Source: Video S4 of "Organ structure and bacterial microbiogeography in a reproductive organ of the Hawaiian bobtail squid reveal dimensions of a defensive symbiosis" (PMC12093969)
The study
The authors image the accessory nidamental gland (ANG) of adult female Euprymna scolopes, a reproductive organ made of epithelium-lined tubules that house symbiotic bacteria. They ask how the organ is built and where its bacteria are. The neighbouring nidamental gland (NG) makes the jelly that coats the eggs.

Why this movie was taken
The paper's other imaging is of fixed tissue; this one shows the organs of a freshly dissected animal. It is a single colour view with no stain or fluorescent marker mentioned, so colours are taken to be those of the tissue and lighting. The NG is at top left; the ANG, with its tubules, is the other tissue, and there is a space between the two glands containing small debris. Other objects are not identified. A mouse pointer is visible, so it may be a screen recording. Frame interval, playback speed and scale are not given.

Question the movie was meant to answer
Is there any movement in the ANG tubules or in the space between the two glands, and if so, of what kind and in what direction?

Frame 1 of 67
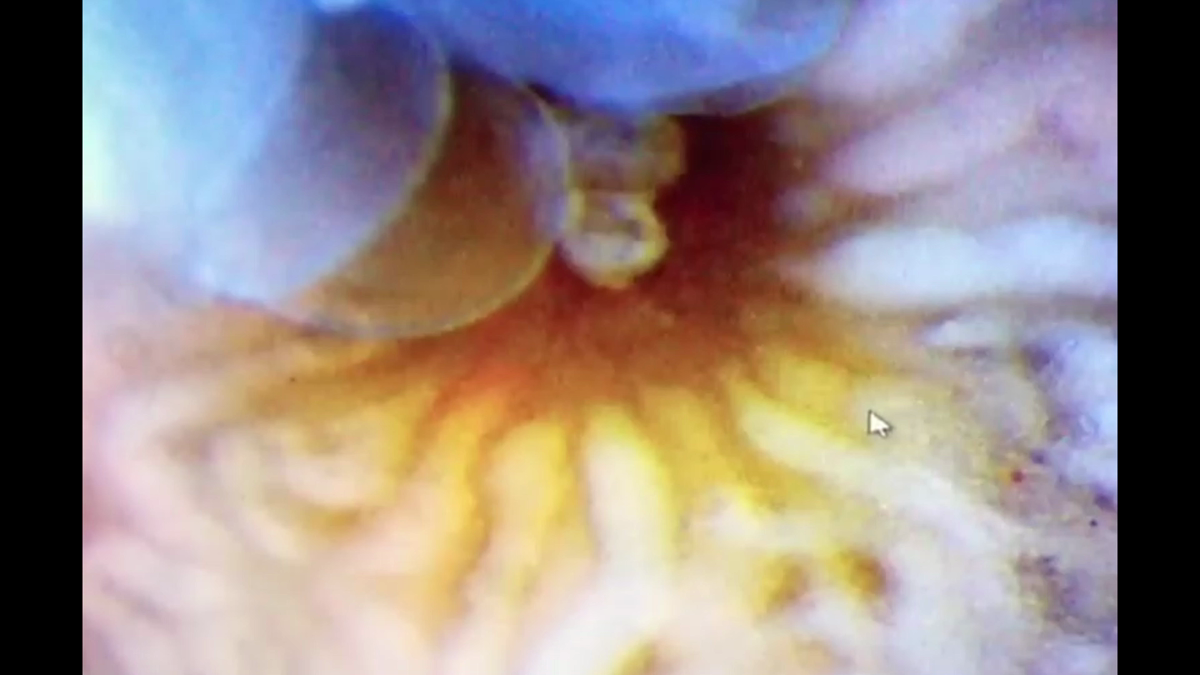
The accessory nidamental gland (ANG) is a female reproductive organ that houses symbiotic bacteria inside epithelium-lined tubules. Here its tubules appear as pale, finger-like ridges that fan out around a darker recess facing the nidamental gland (NG), as though they converge on a shared region. Other work shows that ANG bacteria are also found in the jelly coat of the eggs, where they help protect embryos from fungal fouling. The NG secretes much of that jelly, so symbionts must somehow leave the tubules and meet it. The gap between the glands is a plausible meeting place, although this frame does not show an opening or any release of bacteria.

The movie asks whether anything moves the contents of the tubules or the fluid between the glands. Beating epithelial cilia would probably carry particles along steady, directed paths, whereas muscle would squeeze or shorten the tubules. Passive drift after dissection is the alternative to exclude.

For now the organ is freshly dissected and its tubules look intact and plump. Their tone varies from pale to strongly pigmented, perhaps reflecting different bacterial populations, though lighting and depth could contribute. Small specks lie in the space and could serve as natural flow tracers, but a single frame cannot show whether they move. The rounded, translucent bodies near the NG remain unidentified.

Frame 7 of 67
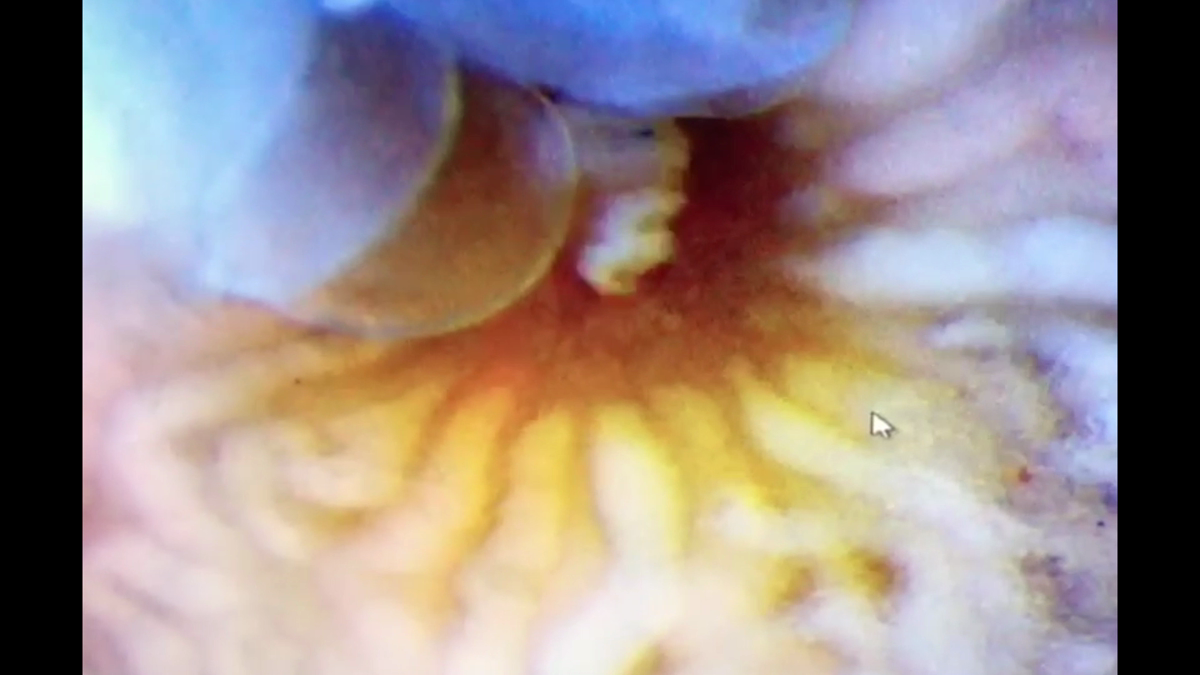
Both parts of the system are already moving: material turns in the space between the NG and ANG, and at least two ANG tubules squeeze. The pale clump beside the NG first shows an open, ring-like face. It then thickens along the side away from the rounded body, and by now presents a narrow, knobbly profile, as if rotating almost in place. A local current would explain this, and cilia on the epithelium facing the space are a plausible driver; residual flow after dissection could also turn a loose clump.

The pale tubule across the recess from the rounded body tightens a neck to about two-thirds the width of the bulb it cuts off beside the recess. In the tubule next to the central one, on the rounded body's side, a waist forms and then lies closer to the recess, while the stretch behind it broadens. A ring of contracting muscle moving toward the recess would do this, as in peristalsis, but no muscle is visible. The central tubule barely changes.

The changes come in two steps with a near-standstill between, so the picture renews slowly and true speed is uncertain.

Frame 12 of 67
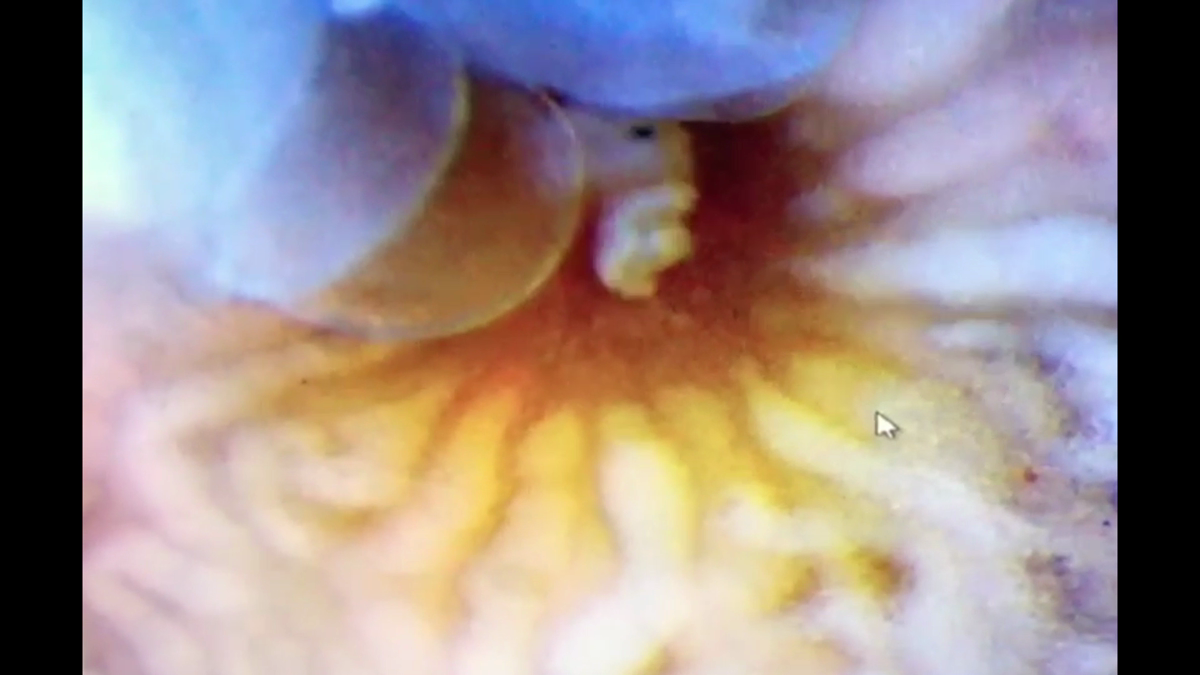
The clump in the space keeps turning in place while the squeezes in the two active ANG tubules progress toward the recess. The clump holds its pose for most of this interval; its knobbly profile then starts to open into a curl on the side away from the rounded body. This is a new view rather than a return to the opening ring, so it continues a turn but does not yet exclude rocking. A sustained current, perhaps driven by cilia, would fit.

In the pale tubule across the recess, the bulb beside the recess slims by about a quarter and the old neck behind it fills out, so the narrow place now lies nearer the recess. In the tubule beside the central one, a sharp waist sits just behind its tip and the outer stretch is broader. Narrowing in front with refilling behind is what a peristaltic squeeze toward the recess would leave. The bulb's contents may have passed into the recess or slipped back outward; none is seen leaving.

A small sideways shift is shared by the mouse pointer, so it belongs to the recording. No particle travels far enough to show flow in the space.

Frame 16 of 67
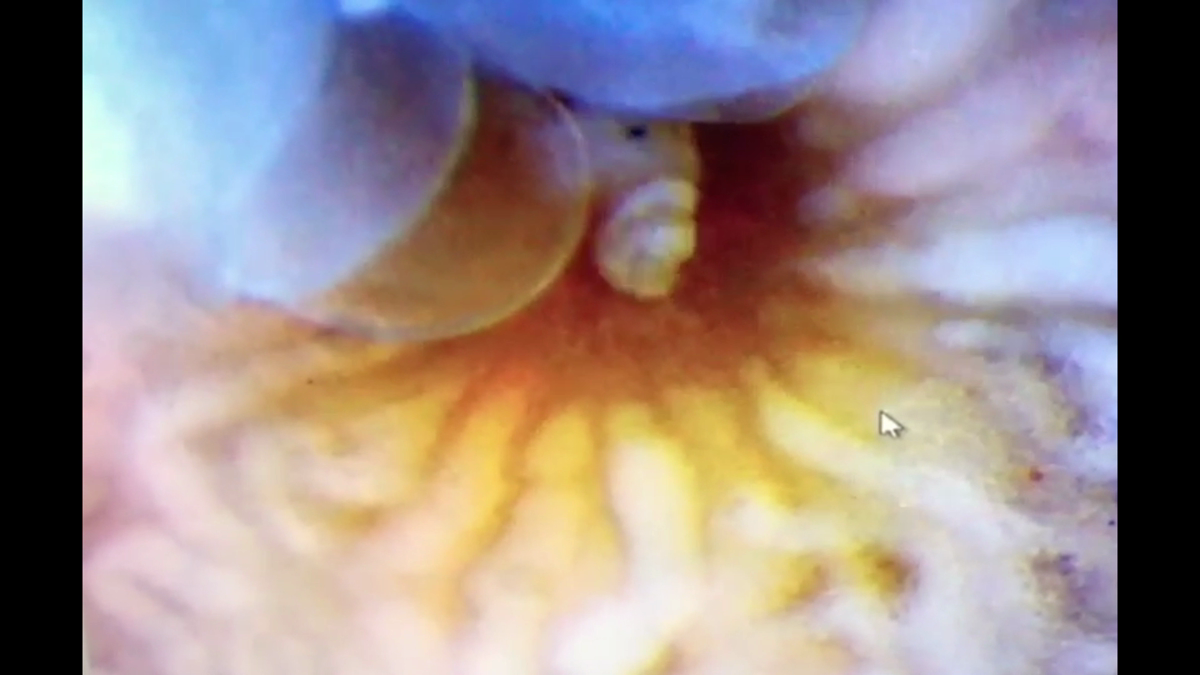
The squeeze in the pale tubule across the recess has reached the end nearest the gap, while the clump between the glands goes on turning. That tubule's inner part is now slim, at little over half its opening width, and the stretch behind it is wide where the neck used to be. A contraction that travelled toward the recess and emptied the bulb would explain both, though the contents could also have been displaced backward, since no material is seen emerging. The tubule beside the central one keeps a waist near its tip, and the central tubule is still even, so the tubules are not squeezing in unison.

The clump holds its pose, then abruptly shows a broader, rounded face with curved ridges, like a coiled strand seen more face-on. It has not returned to its opening view. The dark speck in the translucent piece above it shifts toward the rounded body, so that piece moves too.

Repeated turning makes a single nudge less likely and fits a continuing current, perhaps driven by cilia, but none are resolved. Sloshing or movement by the object itself remains possible, and no drifting particle reveals a flow direction.

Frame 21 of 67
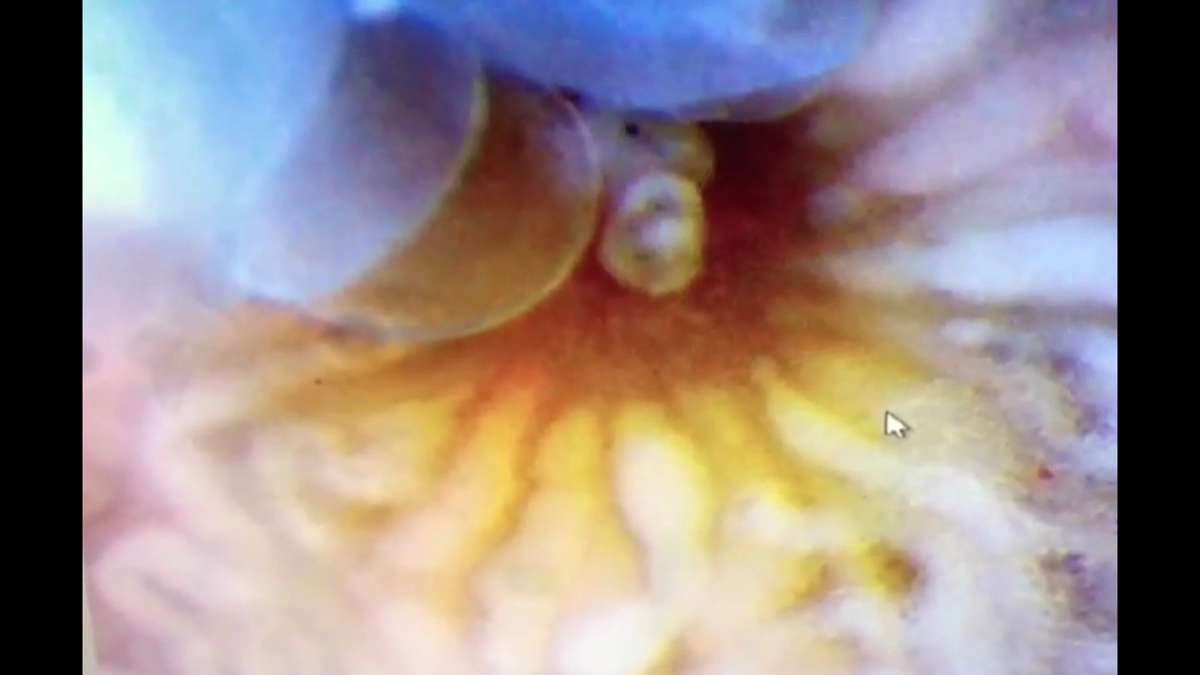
The central ANG tubule begins to squeeze, joining its neighbours, while the debris in the space turns further. After another held pose, the central tubule narrows slightly on the side away from the recess and swells nearer the recess. That is how a local contraction would start to push filling toward the recess, although no contents are resolved and tilting could look similar. The pale tubule across the recess stays slim at its inner end and the adjacent tubule keeps its waist, so each tubule is at a different stage.

The clump swings round to a closed, oval face with a bright core, while its position hardly changes. Its opening view was a cup open toward the NG with a hollow centre, so this looks like another face of the same body and not a completed turn. The translucent piece above changes at the same step: its dark speck shifts toward the rounded body while its opposite edge bulges away. The two pieces probably turn together, which would fit one eddy or one connected strand.

Turning without travel would suit a small recirculating flow, perhaps cilia-driven, but neither cilia nor flow is visible.

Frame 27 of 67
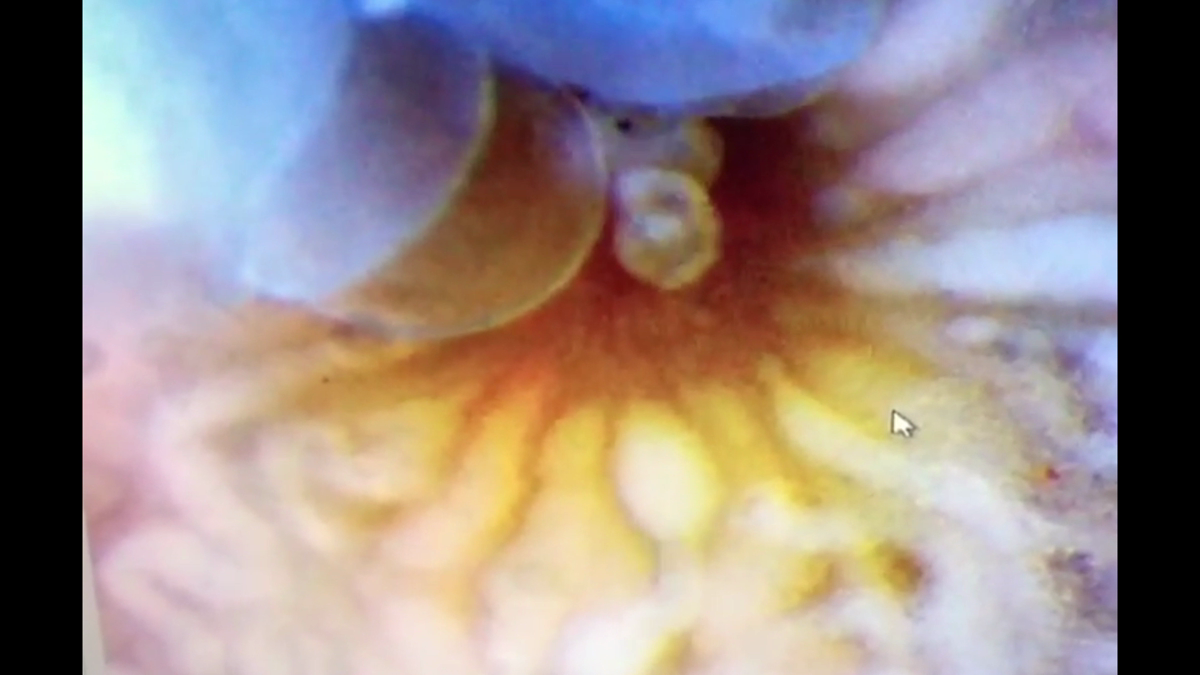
The central ANG tubule now squeezes hard, pinching off a bulb beside the recess. In one step its narrowed outer stretch closes to a neck roughly a third of its original width, and the part nearer the recess swells into a rounded bulb. The shape holds in the following frames, so it is not a flicker or a shift of the view. A ring of muscle closing around the tubule would fit, probably displacing contents toward the recess, although neither muscle nor moving contents is seen. The tubule across the recess is slim at its inner end and the adjacent tubule still carries a waist, so neighbouring tubules remain out of step.

At the same step, the debris by the NG turns to a broader ring with a bright centre, and the dark speck above it shifts further toward the rounded body. This is the face opposite to, or at least different from, the opening cup. Tubule contraction could help stir the fluid between the glands, alongside or instead of cilia, but the picture renews in steps and would make unrelated movements look simultaneous.

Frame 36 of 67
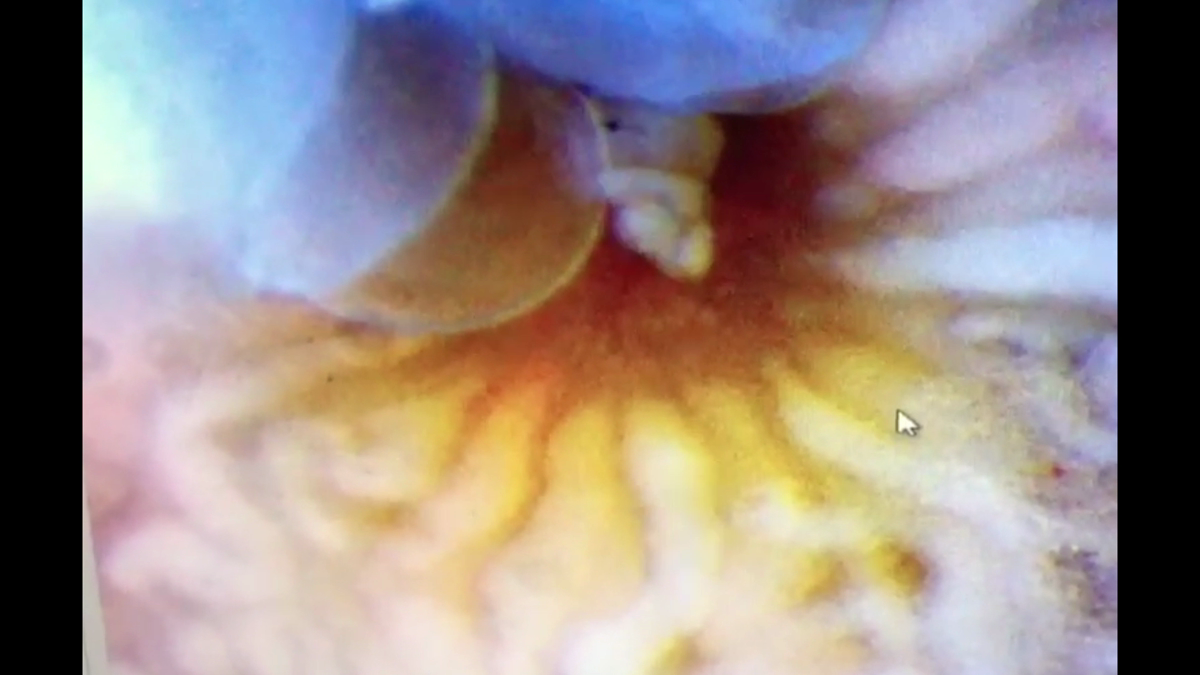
The central ANG tubule's squeeze shifts toward the recess and its bulb shrinks, as expected of a peristaltic contraction. The neck first reopens partly while the bulb lengthens into it. In the next step the neck is gone, the inner part has lost about a third of its width, and the narrowest place lies closer to the recess, with a wider stretch behind it. The bulb's filling may have gone into the recess or back through the reopened neck; none visibly emerges. A simple tilt is less likely now that bulb and neck change in opposite ways. The adjacent tubule loses its waist, and the one across the recess slowly widens again at its inner end, so those two seem to be relaxing.

The debris beside the NG tilts from a ring to an obliquely seen, thick-edged face. It leans the opposite way from the early knobbly profile and does not go back through its earlier views, which argues for continued rotation and against rocking. The dark speck above it has moved all the way toward the rounded body. Cilia-driven flow remains plausible but unseen.

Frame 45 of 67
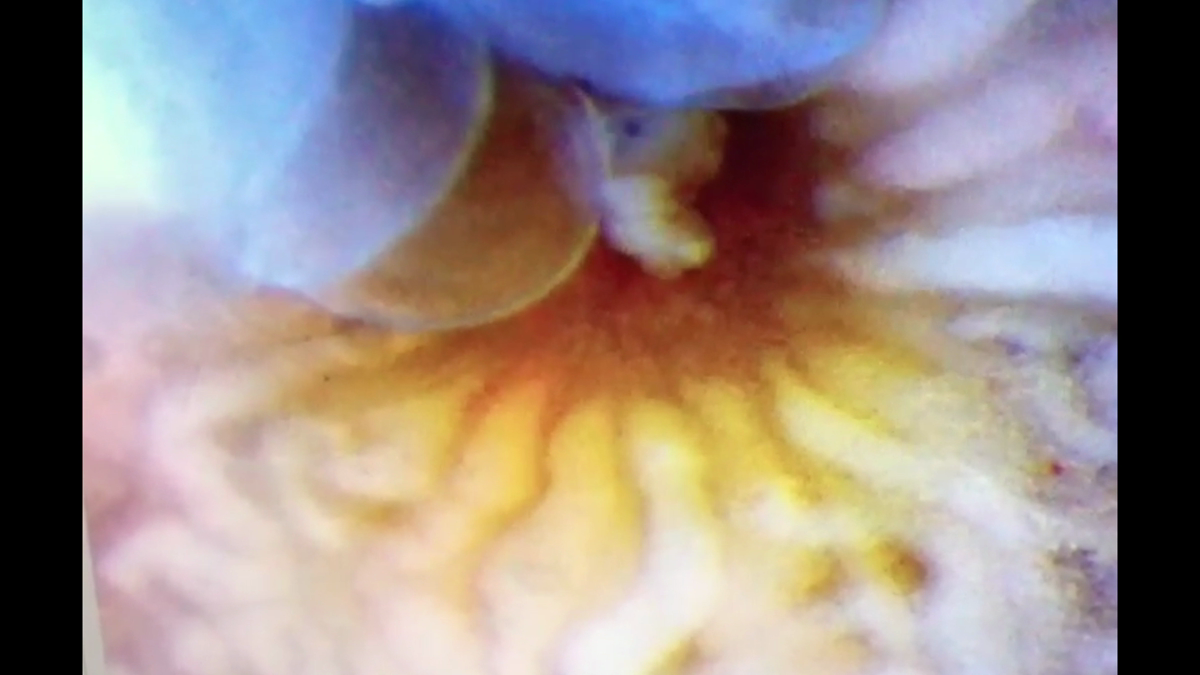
The central ANG tubule's narrowing has moved on to the stretch beside the recess, while the part behind it fills out, the pattern a squeeze travelling toward the recess leaves. The inner end slims and loses most of its pale core, and the outer stretch, where the neck had been, becomes broad and pale. The bulb has emptied: its contents went either into the recess or back past the reopened neck, and the broad outer stretch means backflow cannot be excluded. Muscle is the likely cause, though wall folding could look similar, and no release is visible. Another tubule, two along on the rounded body's side, begins to slim in its outer stretch.

The debris goes edge-on as a knobbly bar, leaning the opposite way from its first such profile, then begins to open on the side facing the NG. This looks like the far half of one rotation. The dark speck in the piece above stops at its limit near the rounded body, then turns back and becomes fainter, as it would on passing round to the far side. The pointer moves while the tissue stays frozen, so true speed is hidden.

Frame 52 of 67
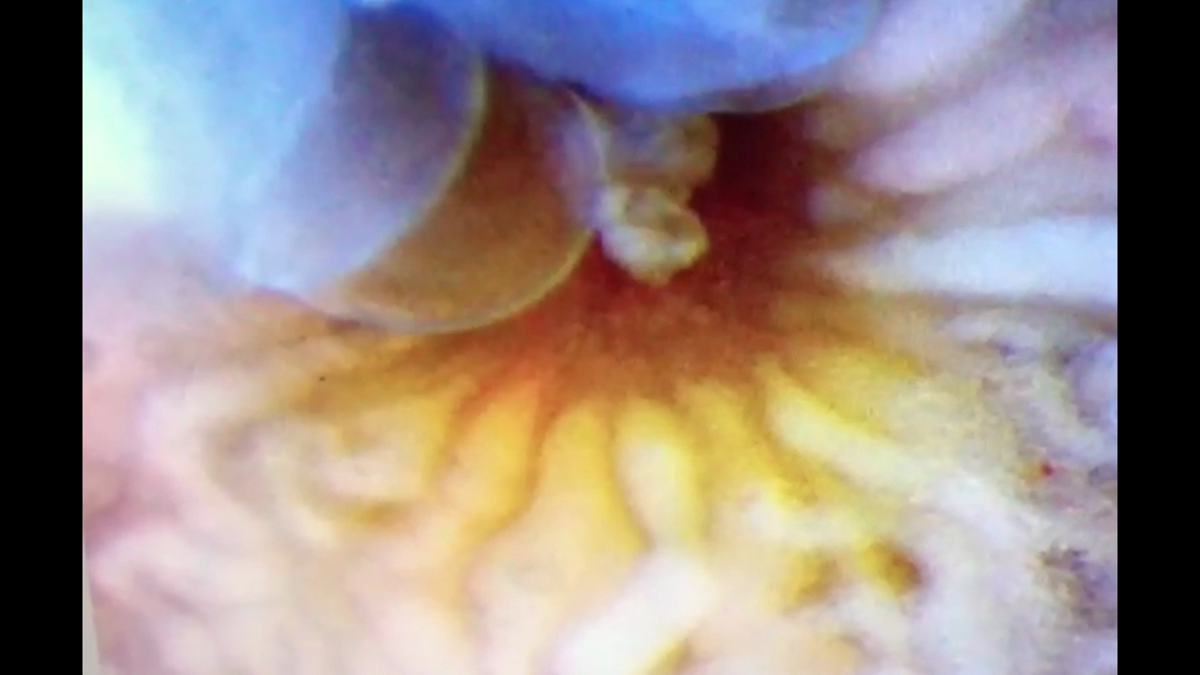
The central ANG tubule forms a bulb and neck again, so its deformation looks like repeated contraction and relaxation. In one step, the slim part beside the recess refills into a narrow bulb with a pale core. The tightest place now lies farther from the recess, in front of a broad, pale outer stretch. The earlier squeeze may have relaxed from its inner edge, or a new one may have begun farther out and pushed some filling back toward the recess; the slow feed cannot separate these. No muscle, flowing contents or release is visible. Two tubules along, the column has become a rounded swelling beyond which it is narrow, so that tubule is probably squeezing its outer stretch too.

In the space, the debris opens from its edge-on bar into a hollow-centred face that is open toward the NG, approaching its opening view. The dark speck in the piece above nearly vanishes and that edge becomes rounder, consistent with the speck being on the far side. Tubule and debris change at the same step, but the feed would make separate motions appear simultaneous, so this does not show that the tubule drives the turning.

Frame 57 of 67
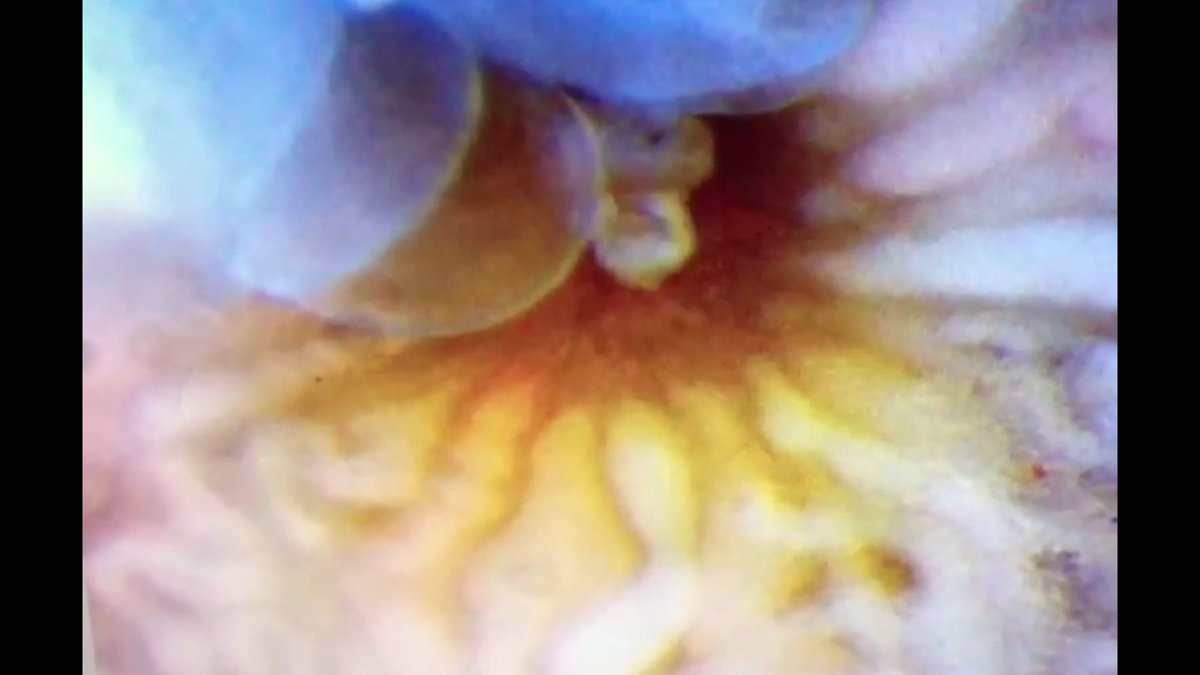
The debris between the glands completes its first full turn, which points to sustained rotation rather than rocking. In one step it goes from its hollow-centred face to a broad, cup-like ring open toward the NG, almost exactly its opening pose, after passing through a different set of views in between. The dark speck in the piece above reappears on the side away from the rounded body, back where it began. It was sharp while moving toward the rounded body and faint on its return, so the near face probably moves toward that body. A steady local current would keep this going; cilia remain unproven.

In the central ANG tubule, the bulb lengthens away from the recess and the neck lies farther out, so the constriction is relaxing at its inner edge or travelling outward. Two tubules along, the narrow place does the opposite: a waist now cuts across the middle of the column, nearer the recess than before, with a swelling behind it. A squeeze moving toward the recess would fit. No debris travels along the space and nothing visibly leaves a tubule.

